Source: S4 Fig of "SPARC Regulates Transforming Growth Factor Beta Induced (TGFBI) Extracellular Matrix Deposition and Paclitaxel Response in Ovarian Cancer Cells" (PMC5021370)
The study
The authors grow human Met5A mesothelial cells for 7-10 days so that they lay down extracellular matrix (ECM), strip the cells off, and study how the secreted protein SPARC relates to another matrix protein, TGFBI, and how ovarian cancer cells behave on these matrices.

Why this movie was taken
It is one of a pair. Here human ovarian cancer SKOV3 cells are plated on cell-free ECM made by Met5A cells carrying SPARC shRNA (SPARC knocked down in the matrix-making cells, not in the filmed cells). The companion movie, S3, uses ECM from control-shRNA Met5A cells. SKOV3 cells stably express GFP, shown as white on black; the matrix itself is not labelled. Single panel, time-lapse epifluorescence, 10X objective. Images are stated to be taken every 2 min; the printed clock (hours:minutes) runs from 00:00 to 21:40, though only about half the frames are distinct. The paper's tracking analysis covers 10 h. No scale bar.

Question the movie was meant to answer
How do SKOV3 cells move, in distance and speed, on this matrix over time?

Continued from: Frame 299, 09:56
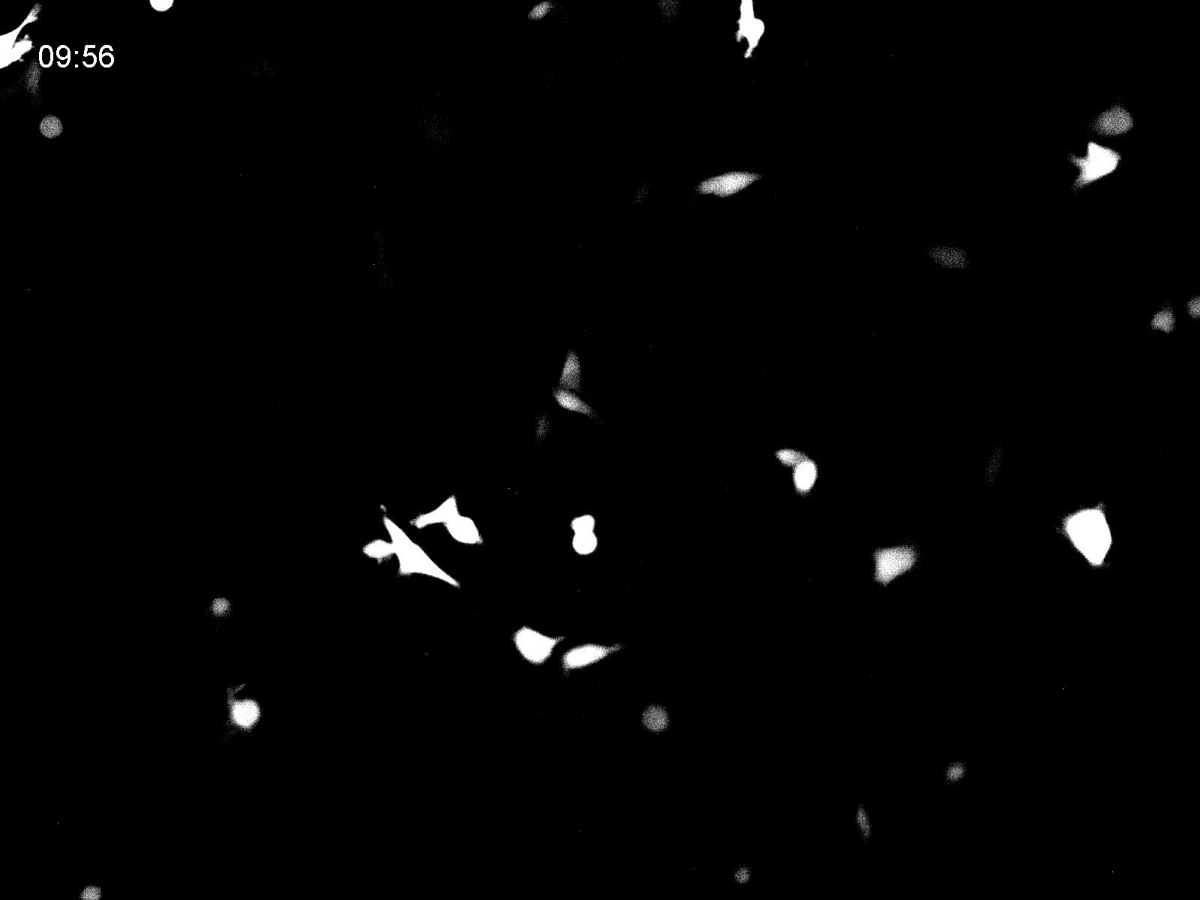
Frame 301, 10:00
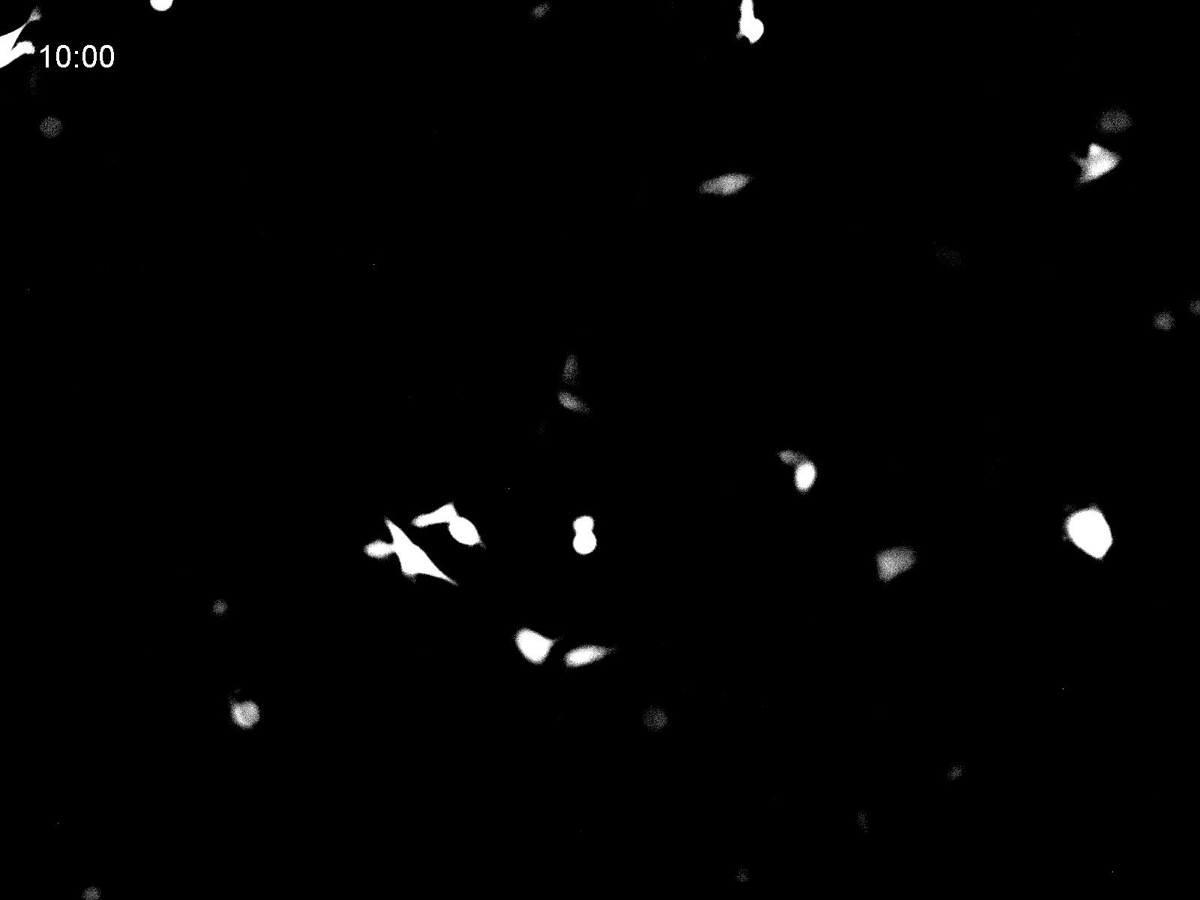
The SKOV3 cells hold their positions over these four minutes, and the clearest change is local retraction. The spiky upper cell, now at the top edge, pulls in its pointed lower process and gathers into a rounded lower lobe, probably because an adhesion released under myosin tension. The large right-edge cell slightly shortens its lower point, continuing its slow reshaping with almost no displacement. The jagged cell and its former contact partner keep their opposing processes, so both remain held along several axes.

The central two-lobed cell keeps its narrow waist, and its lobes neither separate nor merge. That fits a slow or stalled cytokinesis, but a persistent bleb is still possible. Dimming across the whole field explains the faded cells and threads, so they are not evidence of death or detachment.

This is the end of the 10 h covered by the paper's tracking. In this movie, frequent changes of front have often turned protrusion into reorientation rather than sustained travel; whether that reflects SPARC loss needs the control.

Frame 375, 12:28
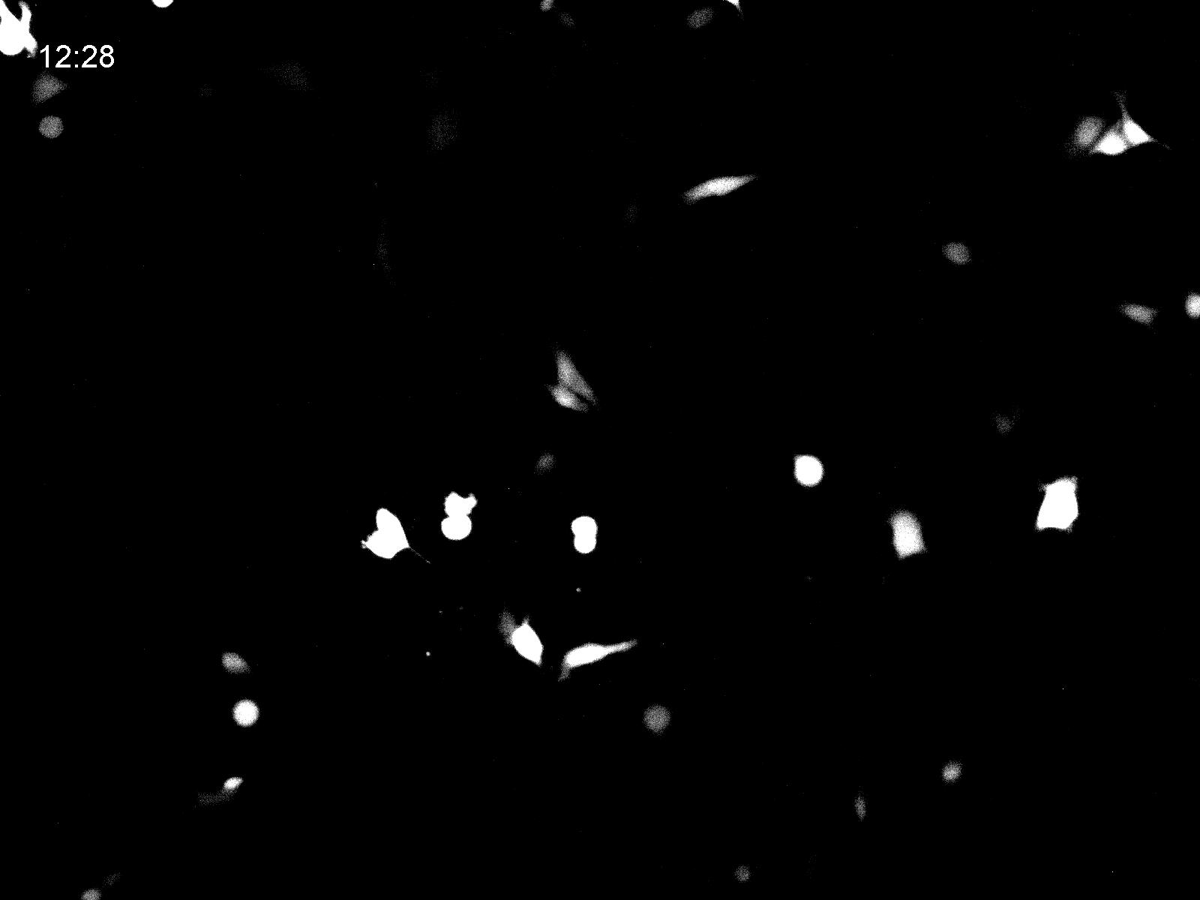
The central SKOV3 cells are drawing in and losing their long axes. The jagged cell withdraws its lower-right tail from 10:24, stays lobed, and by 12:28 is compact with one fine thread, probably a retraction fibre at an old adhesion. Its former partner rounds by 11:12, then raises a lumpy upper lobe, perhaps blebbing. The central two-lobed cell keeps its waist, neither splitting nor respreading, which favours stalled cytokinesis or a persistent bleb over normal division. The diamond cell takes up the last of its arm by about 12:04 and becomes smoothly round, so that arm was probably its own protrusion.

At upper right, the bright cell rounds by 11:12 and a dim extension beside it widens and fills into a second tapered body by 12:28. The timing suits division, but the unequal start also allows a lamella or overlapping cell. The left daughter begins a similar step: from about 11:56 a dim lobe spreads at its upper left while its bright body stays behind.

At left, a small body emerges below the round cell from about 10:32 and crawls down and left behind a dim extension; if it is the vanished bead, that cell survived. Field-wide brightening makes newly visible faint cells uninformative.

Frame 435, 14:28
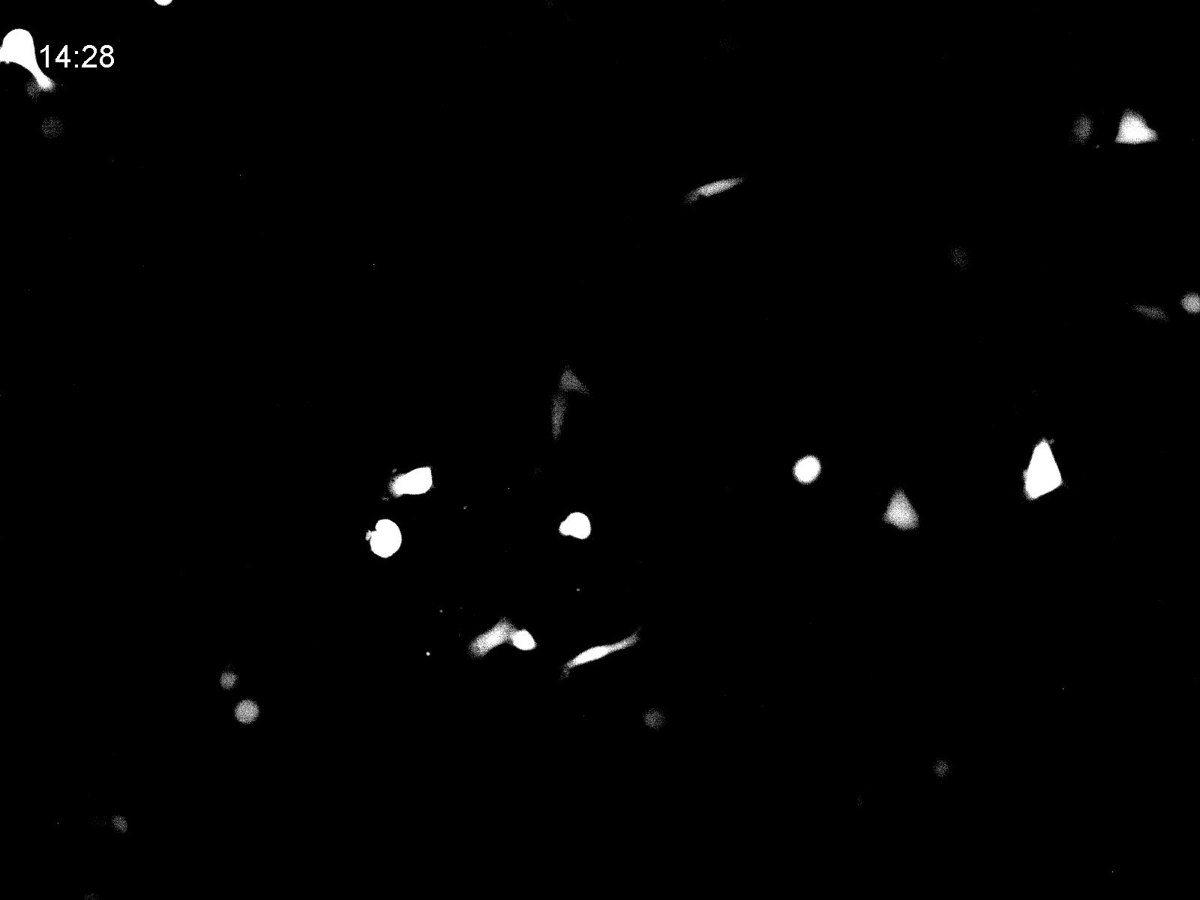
Migration now differs sharply from cell to cell. The jagged cell's former partner pushes its lumpy upper lobe up and left, its body flows in by about 13:28, it briefly rounds, then spreads again farther on. Probably myosin-driven pressure helps a bleb-rich front advance, though ruffles could look similar. The jagged cell keeps rounding beside it without net travel; mitotic entry or contractile detachment could explain that. At far right, the bright right-edge cell draws in its lower point after 13:28, broadens its base and moves up and left, reversing its taper.

Elsewhere cells move by filling an extension. At upper right, the two bright bodies become one outline by 13:08 and shift right, so the cell more likely flowed into its own lamella than divided, though overlap could hide a boundary. The left daughter's dim lobe lengthens leftward as its bright rear shrinks. In the central cell, the upper lobe swells from 12:52 while the lower one shrinks into it, favouring a bleb, protrusion or failed cytokinesis over division. The diamond cell stays round and still. The small cell at left keeps crawling down and left. Field-wide dimming makes faint-cell loss uninformative.

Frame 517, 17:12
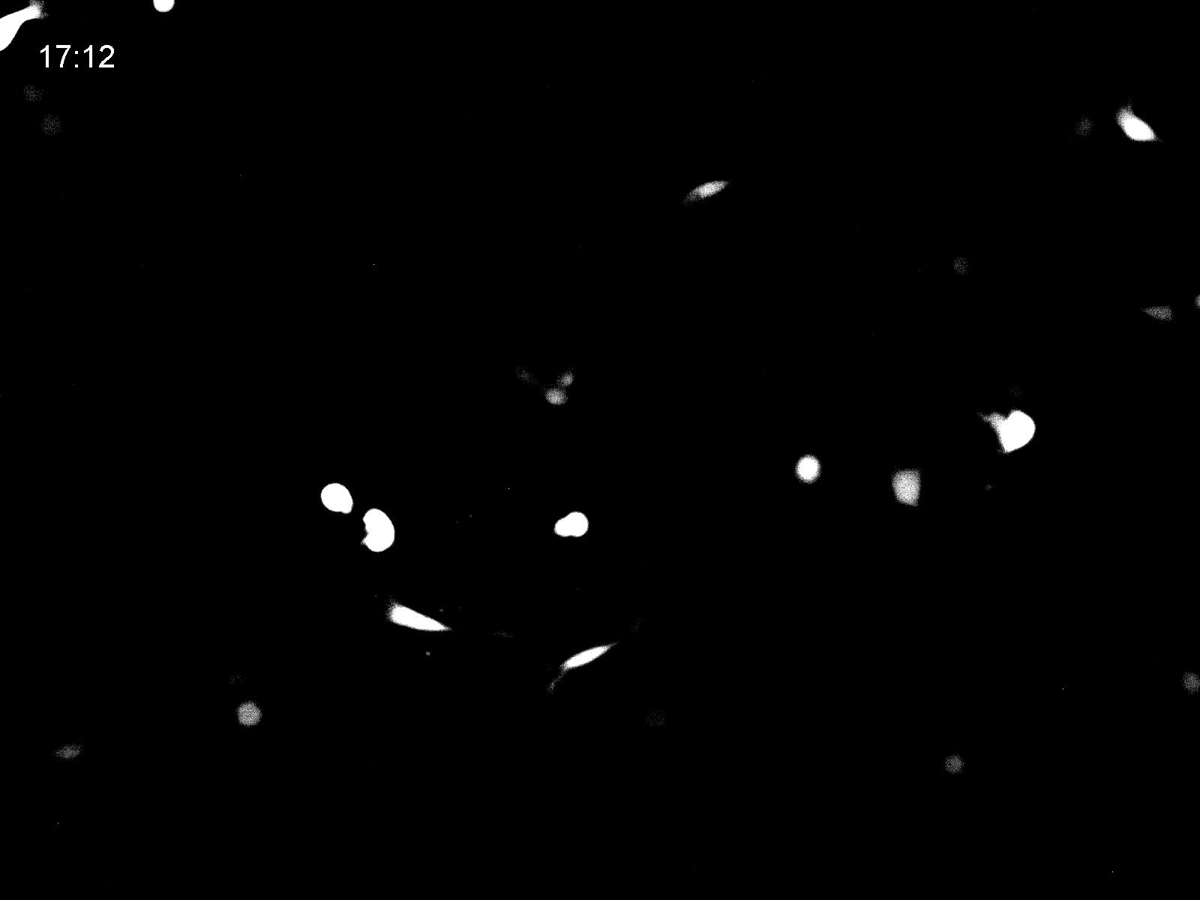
The left daughter of the delayed division now migrates persistently. At 14:28 a bright rounded rear sits behind a dimmer lobe. The two form one elongated body by 15:20, which travels left by about two cell diameters behind a broad front and pulls in its tail, leaving only faint traces. Probably cytoplasm flowed into a gripping lamella before myosin tension freed the rear. Its sister stays a spindle in the same place, held between fine end processes, and from about 14:56 sends a thin, curving process from its lower-left end.

The far-right cell advances up while its lower-left tail leaves a remnant, then flares a right corner, withdraws it by 17:12 and compacts leftward behind an irregular fringe, so its front still turns.

The jagged cell's former partner rounds, brushes past it and continues left. The jagged cell stays rounded without dividing, making ordinary mitosis less likely. The central cell regrows a second lobe by 15:52, so its earlier merging was not final; a bleb or failed cytokinesis both remain possible. The diamond cell remains round and motionless. The small cell at left turns from leftward to upward crawling after about 15:20.

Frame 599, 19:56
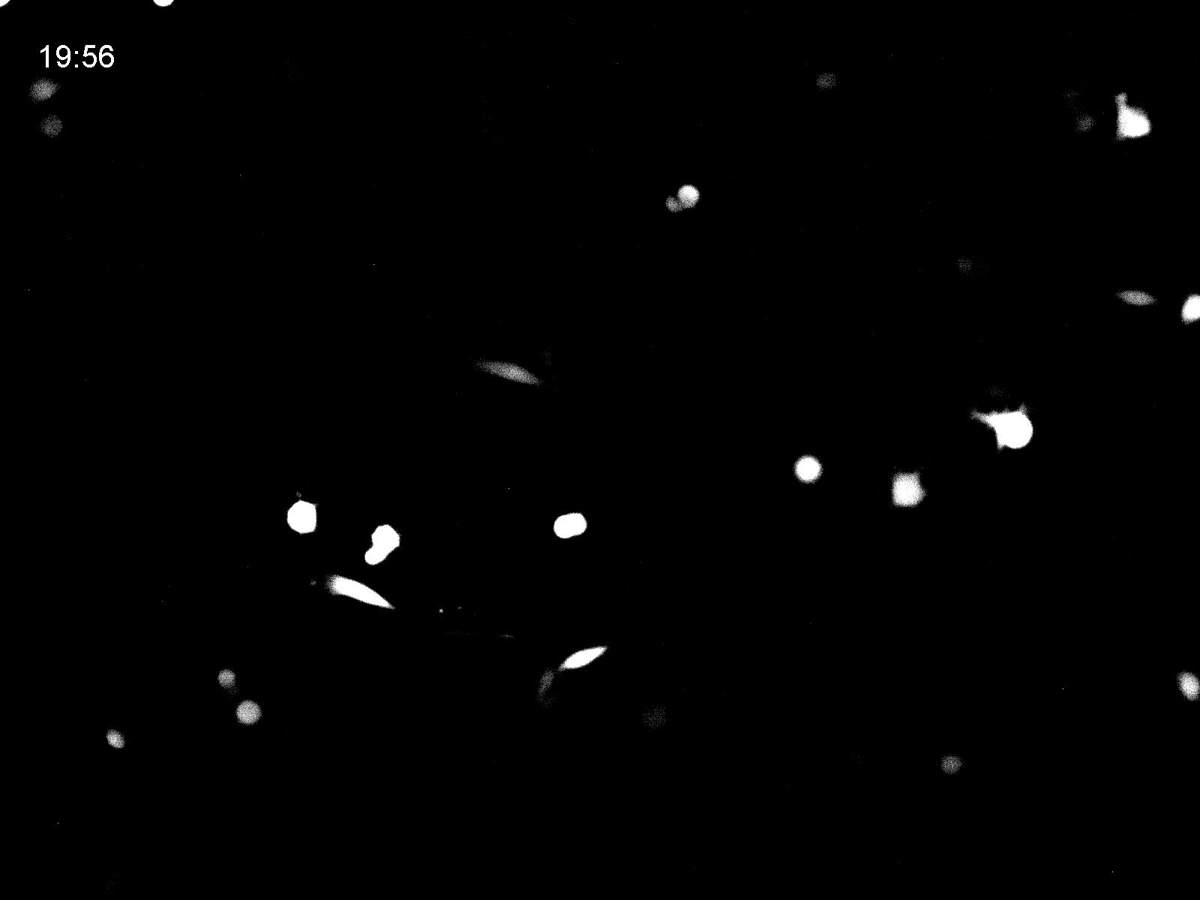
Some SKOV3 cells travel by moving their contents into a process already reaching over the matrix. The dim cell near the centre shows it best: its faint left process fills between 17:40 and 18:32 as its paired right-hand lobes shrink, and by 19:04 it is a spindle displaced left. Probably the process gripped first and myosin drew the body in.

The left daughter still makes net leftward progress, but not smoothly. It stretches with a long tail until 18:32, pulls back its front and swings steeply by 19:04, then extends left again, leaving small remnants behind. Its sister stays put while the thin process at its lower left widens into a dim fan from about 18:32. The far-right cell repeatedly swaps processes around a nearly stationary body. The jagged cell's former partner turns down-left and compacts; the small cell at left now heads right.

Rounded cells stay ambiguous. The upper-middle spindle rounds by 18:08, and a smaller, dim lobe gathers by 18:32 where its faint lower-left tip had been, which suggests a filling process more than a new furrow. The jagged cell becomes round by about 19:16, then two-lobed from 19:40; a bleb or cytokinesis could do this, so my doubt about mitosis there should stay open.

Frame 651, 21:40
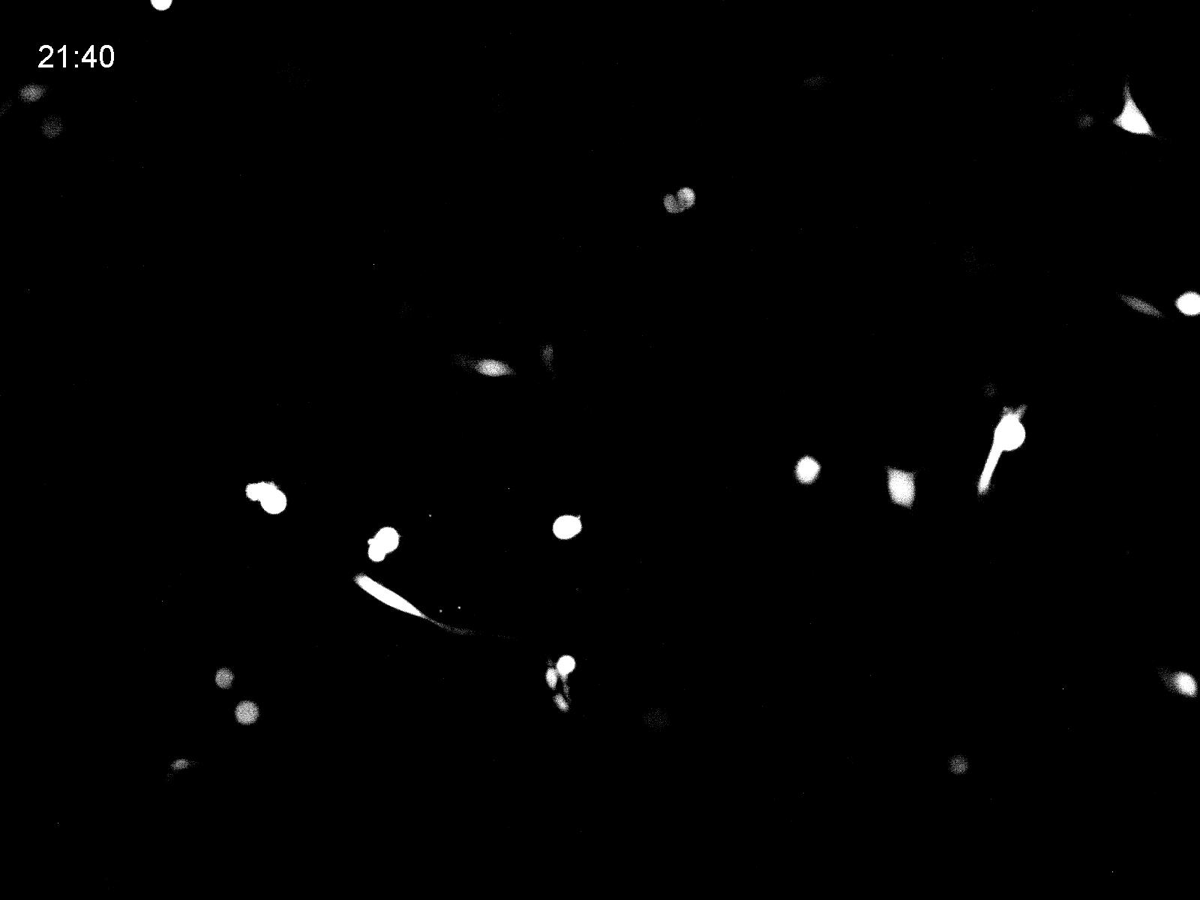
The SKOV3 cells end the movie still switching direction. The left daughter withdraws its left front by 20:16, then stretches right from 20:48 and shifts back that way. A fine thread joins its rear to the faint traces it had left from about 20:08, and by 21:40 its thin process lies along them, so a retraction fibre that never fully released may guide the return. The far-right cell drops its upper-left process by 20:48 and sends out a long lower one, fastest after 21:20, but its body has not followed. The jagged cell's former partner turns up and left behind a lumpy, probably bleb-rich front.

The jagged cell's lobes merge, reappear and merge again, favouring blebbing over cytokinesis. The lower-central spindle, the other daughter, rounds into a small body from about 20:16 while the dim fan beside it, probably its own process, brightens and breaks into beads. Apoptotic fragmentation is plausible, but a collapsing process filled with cytoplasm could look similar. The upper-middle cell's lobes become more equal over more than three hours, against about a quarter of an hour for the division seen here, so contents moving into a process fits better than cytokinesis. Whether this instability reflects SPARC loss needs the control.

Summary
SKOV3 cells crawl by gripping mesothelial matrix with new protrusions, pulling the body forward and releasing the rear; integrins, actin and myosin are presumed, since only cytoplasmic GFP is visible. At 00:00 most cells are round, and a few have spiky margins. By 00:40 to 01:12 some carry broad fronts and thin tails, and by 01:48 bodies flow into lamellae. From then on, fronts repeatedly collapse and re-form, so many cells turn more than they travel. The dome-shaped cell rounds by 02:08, divides around 05:40 to 05:52, and its daughters respread by 07:24. Two neighbours touch and part between 07:44 and 09:08. The diamond cell travels until about 06:30, then rounds and stays in place from about 12:00 to the end. Several later moves share one form: a dim process extends, fills with cytoplasm, and the old body empties into it. One contact partner and the left daughter travel left, the daughter partly returning; the jagged and central cells stay rounded or lobed.

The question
The movie answers this well in relative terms. Movement is slow, intermittent and uneven. From 00:00 to 10:00 the right-edge cell and the compact cell below the diamond cell each advance about four cell diameters, the second almost straight; the diamond, upper-right and spiky upper cells advance about three. The jagged cell shifts about one diameter despite a path several times longer, and by 21:40 is within one diameter of its start. Its contact partner gains about one diameter by 10:00 but about five by 21:40, so some travel falls outside the paper's window. Fixed cells show no stage drift.

The same automated tracking of the first 10 h in S3 gives faster cells on control matrix: median speed about 20 pixels per hour, against about 10 here (27 and 35 tracks), and median 3 h displacement about 45 to 50, against about 20. Per cell diameter, that is about 0.5 per hour against 0.3. Both populations overlap widely and path straightness is similar, so the difference is mainly pace, not turning. This fits reduced migration on SPARC-depleted matrix, but it compares one field each and assumes equal magnification; there is no scale bar.

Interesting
1. *Prolonged rounding before division.* The dome-shaped cell stayed round for about three and a half hours, then made two daughters that respread. This could reflect mitotic checkpoint delay, weak matrix anchorage or light stress. Division is certain, the cause unknown. Test with H2B-mCherry on both matrices, at lower light doses.

2. *GFP-positive remnants.* Cells leave bright spots or traces where processes had gripped (02:28, 03:16), and at 21:40 the left daughter's process lies along earlier traces. They may be broken retraction fibres or migrasomes, vesicles known to form on retraction fibres at integrin-rich sites (PMC10397319). Deposition is fairly certain, guidance speculative. Test with paxillin and tetraspanin-4 markers, and by comparing path reuse with randomised tracks.

3. *Slow lobes that are not divisions.* The central, jagged and upper-middle cells gain lobes over tens of minutes to hours, whereas the one clear division forms equal lobes in about a quarter of an hour. Blebs, filling processes or failed cytokinesis could explain them. Test with LifeAct, membrane and nuclear markers, and ROCK or myosin inhibition.

